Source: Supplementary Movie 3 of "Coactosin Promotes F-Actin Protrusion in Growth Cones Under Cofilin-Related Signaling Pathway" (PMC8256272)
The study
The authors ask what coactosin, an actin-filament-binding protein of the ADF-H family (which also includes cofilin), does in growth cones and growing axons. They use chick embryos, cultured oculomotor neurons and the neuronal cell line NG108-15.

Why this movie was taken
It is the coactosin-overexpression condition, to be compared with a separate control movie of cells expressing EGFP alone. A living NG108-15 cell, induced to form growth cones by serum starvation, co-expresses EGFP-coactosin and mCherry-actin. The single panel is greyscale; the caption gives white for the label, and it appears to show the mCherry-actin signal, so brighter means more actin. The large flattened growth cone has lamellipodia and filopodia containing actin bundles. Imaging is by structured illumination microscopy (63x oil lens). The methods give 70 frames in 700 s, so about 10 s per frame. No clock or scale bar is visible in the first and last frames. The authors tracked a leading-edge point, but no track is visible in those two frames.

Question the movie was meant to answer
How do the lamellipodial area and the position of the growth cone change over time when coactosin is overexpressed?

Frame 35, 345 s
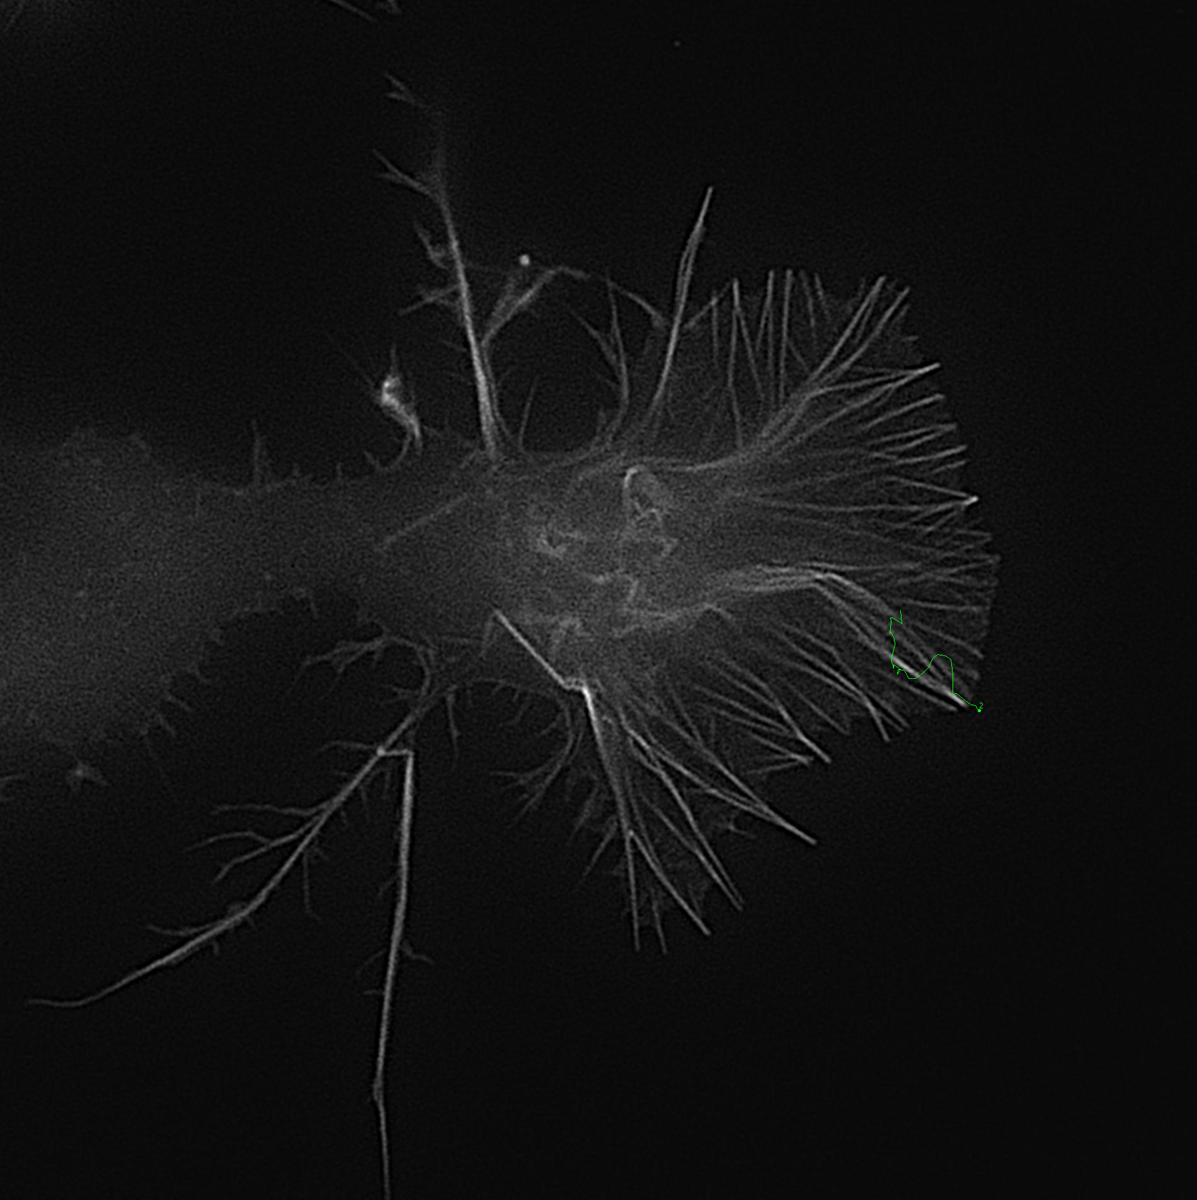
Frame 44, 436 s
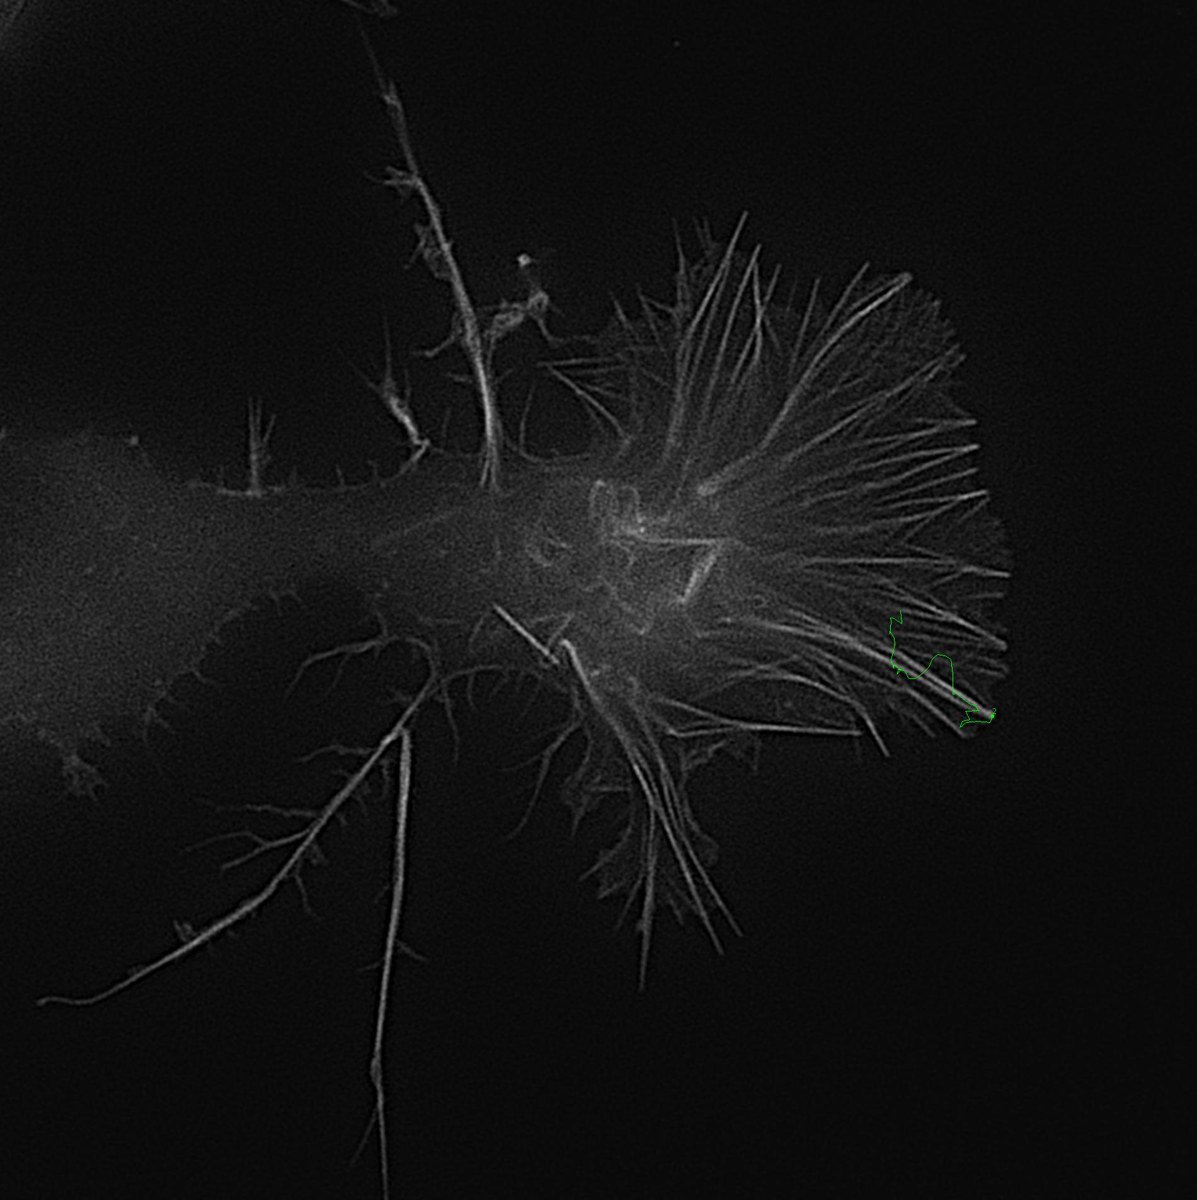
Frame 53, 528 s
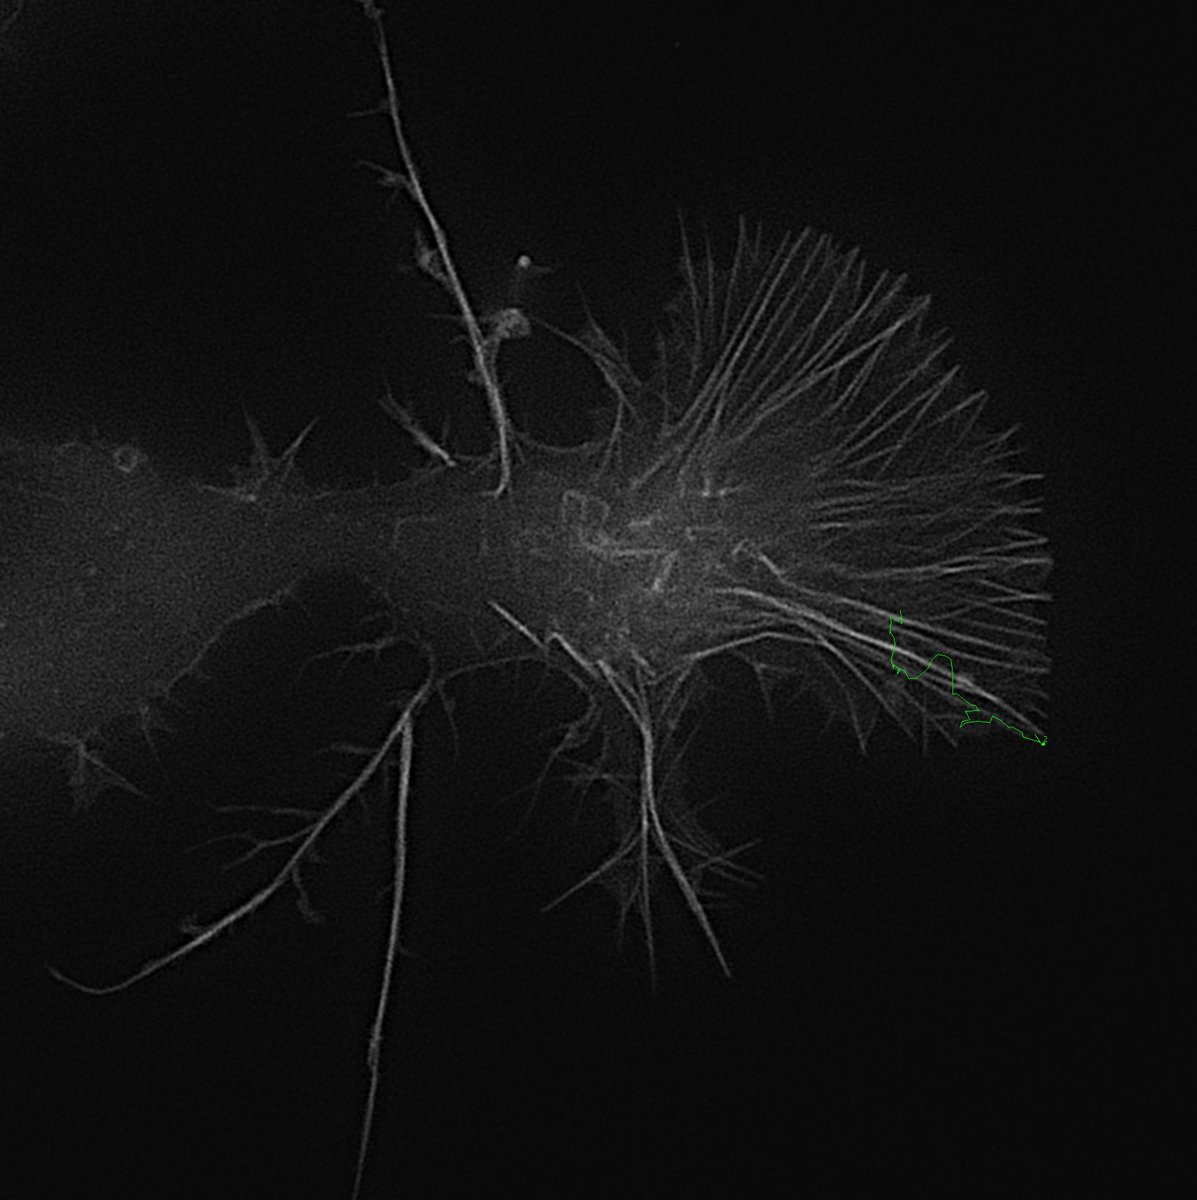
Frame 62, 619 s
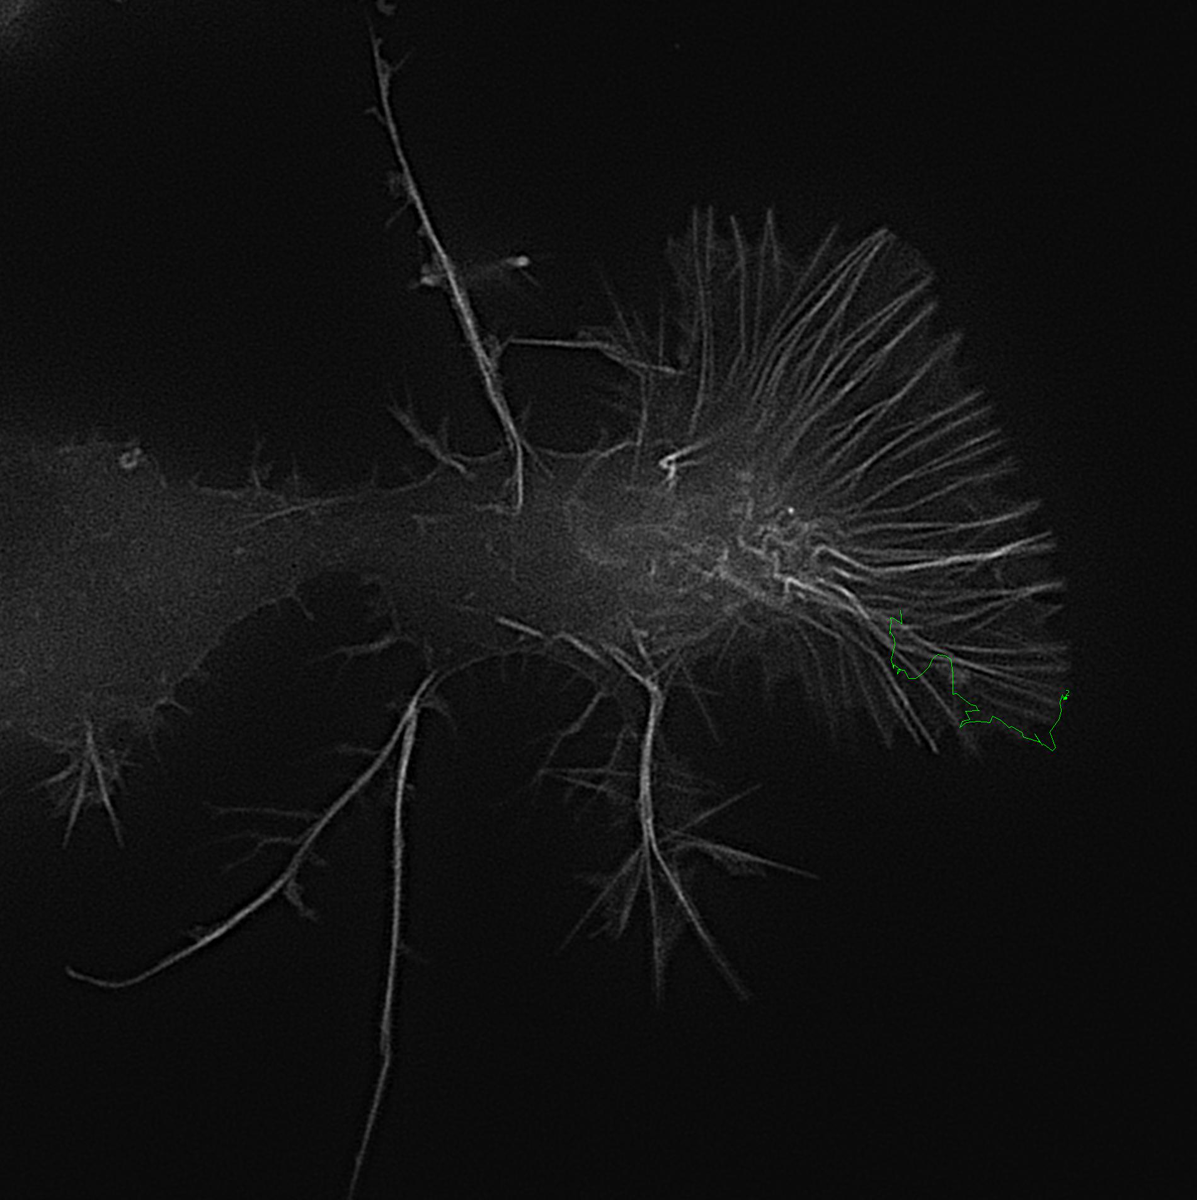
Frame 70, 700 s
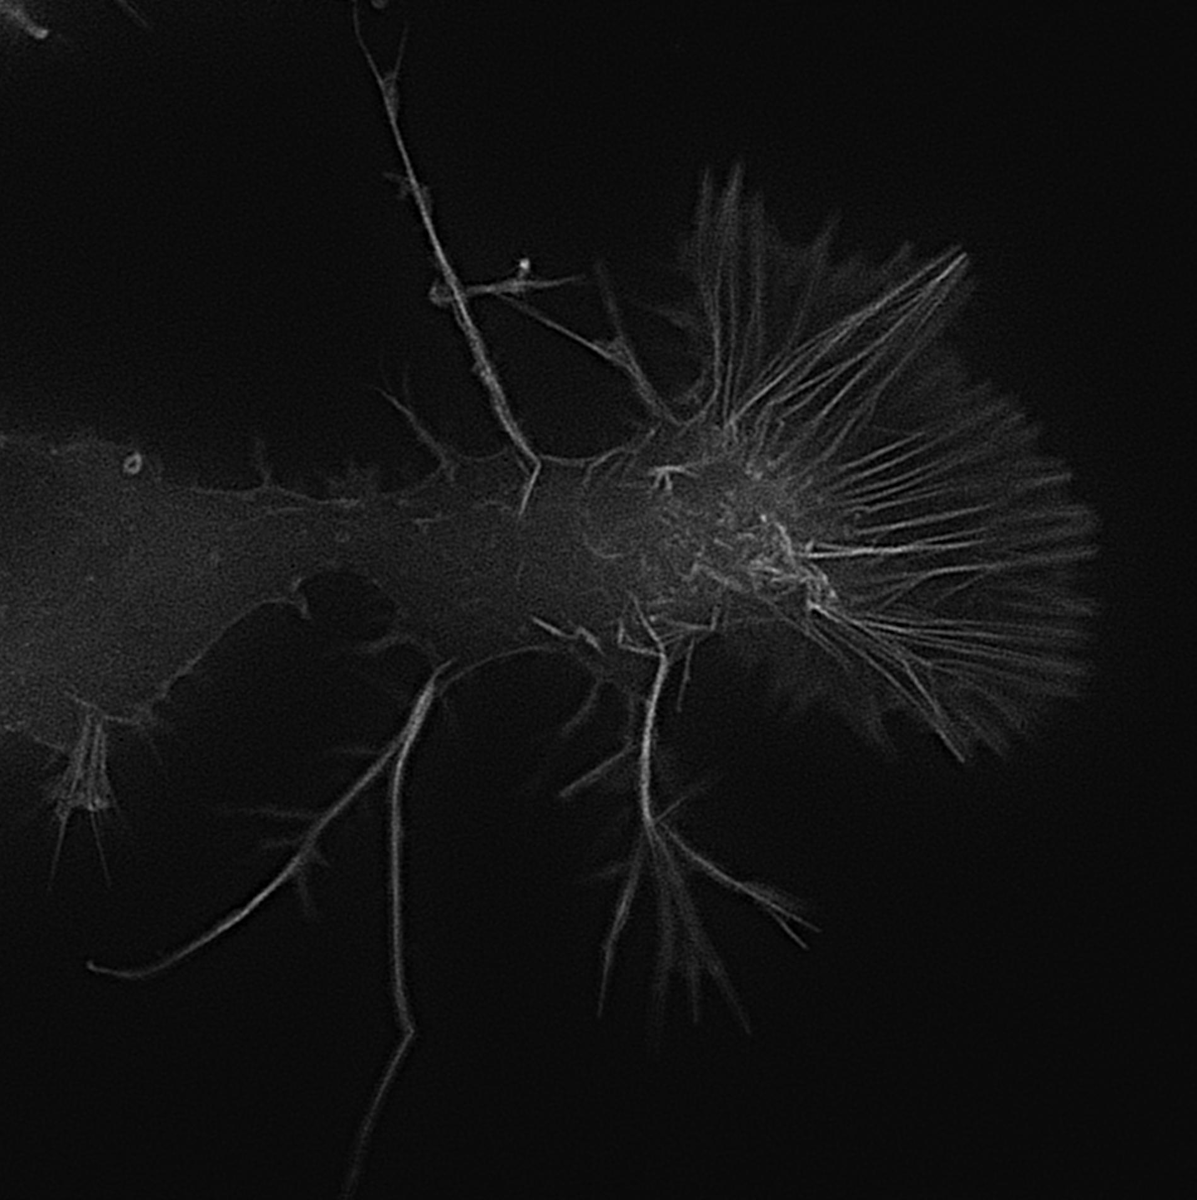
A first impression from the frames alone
Front stalls coincide with bundle breakage or crumpling, and surges follow, like a load-and-release cycle. Seen: the front stalls at about 365-426 s while the bundle behind the tracked tip kinks and its inner arm separates, then surges at 436-487 s. It stalls again at about 540-630 s while many inner ends crumple together, then advances after about 640 s. An earlier, weaker case is the upper front stalling while the thick bundle knots (162-183 s), with broader advance from about 193 s. Established: edge advance equals assembly minus retrograde flow, so flow or coupling changes alter it. Inference: tension or flow may build until bundles fail, and unloading may then let the edge move faster. The background does not predict this pulsing, and the earlier notes list stalls and breakages separately. The weak point is two clear cycles, with the second surge partly defocused.

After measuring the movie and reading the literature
Growth-cone front pauses, then surges, once convincingly
In one moving nerve-cell tip, the middle of the front paused while a large actin bundle folded and then surged forward, but only one of the three proposed episodes holds up, and across the movie folding does not predict how fast the edge moves.

The tests that would decide cause, myosin II inhibition and more cells, cannot be run on these movies, and the sector correlation that could be run came out against the proposed cycle.

A growth cone advances when actin is added at its front faster than the network slides back. The first reader proposed that the front stalls while bundles kink and break, then surges as load is released.

One of three episodes holds, in one cell. A thick bundle folds by frame 37 and its inner arm separates at 40-43. Outside the fold, three of eight sectors stop and slip back at frames 37-42, then advance at 6.5-8.9 px/frame, about 3 um/min, at 43-49. Drift and timing do not explain it. It is not the whole front: the sectors around the tracked tip kept advancing and the upper front retracted during the surge. In the second episode the stall begins before the crumple and the next advance starts while crumpling continues. The early one is not reproduced and falls in refocusing.

Video_1 is the same cell without the overlay, and its actin gives the same retrograde flow. Flow matters in the first event: it rises into the stall and eases into the surge. Its share of the surge is about 30% in actin but 61% in the coactosin channel measured deeper, so whether slower flow or faster assembly dominates is unsettled. Over the whole movie, bundle disorder does not predict edge speed (max |r| 0.17, threshold 0.22), although a planted relation with 10% of the variance was found 89 times in 100. That test is same-sector and linear and could miss rare or cross-sector effects. Thirteen of 29 surges had no raised disorder beforehand.

Against my reading: edge speed and flow are weakly negatively correlated in all eight sectors and in 7 of 10 in the EGFP control. In the control a fold is also followed by modest advance in five upper sectors, without visible breakage. So folding is not specific to coactosin, and the sequence may recur weakly in that one cell.

The source paper plots only average area change and extension rate. Bundle breaking and folding with a pause is known in NG108-15 cells (PMC3705140). What remains is one local pause-and-surge beside a folding bundle, most likely ordinary edge fluctuation. A repeated load-and-release cycle is not supported; an occasional local effect is possible and untested.

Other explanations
1. Load and release as a local, occasional effect, about 17%. For: cycle 1 order; flow falls after its peak by 30-61% of the surge; weak control counterpart. Against: no lagged correlation; cycle 2 stall precedes the crumple; flow also rose in sectors that only slowed or kept advancing; the fold looks compressive, not a tensile snap (inference). As a repeated cycle driving the front it is not supported (1 of 3 episodes).
2. A cell-wide flow pulse both finishes the fold and stalls the edge, about 15%. For: flow peaks at frames 38-39 in most sectors, not explained by stage shift or timing gap. Against: several of those edges kept advancing; seen once; contractility not measured.
3. Focus, drift, overlay or bleaching artefact, about 3% for cycle 1. Against: sharpness 4.0-4.5 over frames 30-52, even clock and little drift, overlay-free actin gives the same flow (r 0.95-0.99). It does weaken the early case and frames 68-70.

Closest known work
PMC3705140 (opened) is nearest: NG108-15 growth cones in which bundles break, kink and fold onto the central domain during 'fold collapse', a transient pause. Same: cell type, sharp kinks, folding with a pause. Differs: filopodia lacking lamellipodial support, during collapse; the passages read give no sectorwise edge-speed or flow coupling. What is left as new is one local stall-flow peak-surge sequence in a spread, advancing lamella. It cites Betz et al. 2009, Biophys J, 'Stochastic actin polymerization and steady retrograde flow determine growth cone advancement' (title only; not found by search, a check, not opened).
PMC7296148 (opened): in shape-confined fibroblasts bundles buckle and break, then move at a changed angle; no edge surge in the passages read.
PMC4713067 (abstract opening only): protrusion/retraction cycles and flow in DRG growth cones. PMC2535565, PMC6225807 (abstract openings only): flow, adhesion, clutch.

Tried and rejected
Intensity threshold for the edge caught haze. Reading the authors' track head from the overlay was unreliable. First drift checks failed on weak features and were replaced. Overlay contaminates sectors -2 to 14 deg, so flow was repeated on Video_1. Correlation of edge speed with edge speed plus flow (0.65) is not used, since they share a term. The first report's statement that the surge is mostly assembly is withdrawn: the coactosin channel gives flow the larger share. A run with no output was redone. Video_2 has no scale bar, so its lower flow (5.9 px/frame) is not compared in um. Not run: disorder correlation in the control, cross-sector coupling, myosin II inhibition, more cells.

